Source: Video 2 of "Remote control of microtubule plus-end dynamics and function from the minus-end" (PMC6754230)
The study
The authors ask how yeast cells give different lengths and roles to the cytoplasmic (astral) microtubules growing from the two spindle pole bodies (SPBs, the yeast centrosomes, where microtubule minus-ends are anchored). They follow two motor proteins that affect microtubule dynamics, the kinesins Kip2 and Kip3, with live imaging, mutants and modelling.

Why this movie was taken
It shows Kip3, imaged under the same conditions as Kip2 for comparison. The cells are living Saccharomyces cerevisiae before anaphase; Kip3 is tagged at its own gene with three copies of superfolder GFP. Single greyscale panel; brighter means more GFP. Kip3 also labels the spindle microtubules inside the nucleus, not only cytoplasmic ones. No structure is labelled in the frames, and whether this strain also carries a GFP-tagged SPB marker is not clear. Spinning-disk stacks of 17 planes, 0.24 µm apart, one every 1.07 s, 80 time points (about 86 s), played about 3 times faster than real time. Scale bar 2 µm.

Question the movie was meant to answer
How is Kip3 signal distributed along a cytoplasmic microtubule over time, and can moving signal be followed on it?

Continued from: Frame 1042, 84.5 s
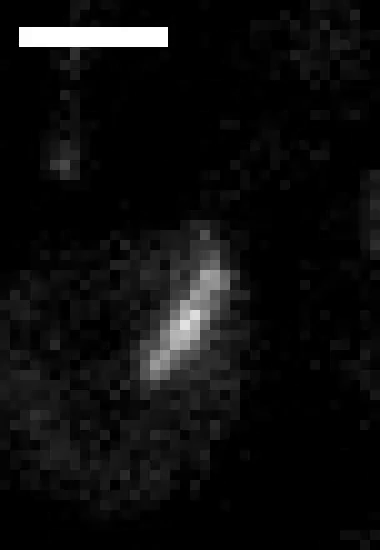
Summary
Kip3, a kinesin-8, walks to microtubule plus-ends in other work and promotes their disassembly. This pre-anaphase cell keeps Kip3 on a spindle about 1.6 µm long and on a bud-directed cytoplasmic microtubule, sparse near the SPB and densest at the presumed plus-end. The strain also carries Spc72-yeGFP, so signal at the spindle ends mixes SPB and Kip3. The opening image is held until about 12 s. To about 44 s the microtubule stays near 1.9 to 2.2 µm, apart from a brief apparent retreat at about 29 to 31 s that is probably tilt, while its tip pool repeatedly dims and recovers and fainter shaft signal rearranges. From about 44 to 49 s it appears to shorten to about 1.65 µm, and by 61 s to about 1.25 µm, with pauses. The compact tip pool is gone by 64 s. Kip3 then marks only a faint shaft and, from about 70 s, a short stub that swings about the SPB. The spindle tilts without elongating. The field bleaches steadily, with cytoplasmic signal falling to about a third, so part of the late loss of Kip3 is bleaching; the second-scale changes at the tip are too large and fast for that.

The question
The movie answers partly. The distribution is clear while the microtubule is long: Kip3 forms a gradient rising toward the plus-end and usually a bright tip pool (0, 17.3 and 32.0 s). This profile is not constant. At 54.0 s only a dim outer stretch remains, and at 84.5 s a weak stub near the SPB. Moving signal is followed only tentatively: shaft patches shift outward at 28 to 32 s, at roughly walking speed, and at 39 to 44 s, the second merging with the tip. Each shift is close to the limit of resolution, and patches blur, stall or slip back, so no single motor or cluster is tracked confidently. Landing, walking and detachment remain the likeliest explanation, but direct tip binding is not excluded.

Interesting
First, shortening began after a shaft patch merged with the tip (about 44 to 49 s). Kip3 arrival might trigger shrinkage, but similar tip peaks earlier did not. The length did not return when the microtubule swung back (48 to 54 s), which supports real shortening, yet the retreat was about ten times the mean shrinkage rate reported in other work (PMC2958848), so tilt probably exaggerated it. Confidence is moderate for net shortening and low for Kip3 as its cause. Imaging Kip3 with labelled tubulin in many cells, measuring length in 3D, and comparing motor-dead Kip3 would test it.

Second, the bud-facing spindle end was prominent from about 50 to 70 s, then mid-spindle was strongest again. Spc72-yeGFP at the SPB explains a spot there, but probably not its rise and fall, so Kip3 may redistribute among kinetochore and overlapping microtubules. Confidence is moderate for the change, low for the cause. An SPB marker and a kinetochore marker in other colours, with photobleaching of half the spindle, would test it.

Third, the microtubule and spindle pivoted separately, with quick reversals (about 30 to 33 and 48 to 54 s). This suggests a flexible SPB attachment with brief cortical forces; in other work such pivoting depends largely on the Kar9 pathway (PMC3983083). Confidence is moderate for pivoting, low for pulling. Cortex and SPB labels in dynein or Kar9 mutants would separate pulling from passive motion.

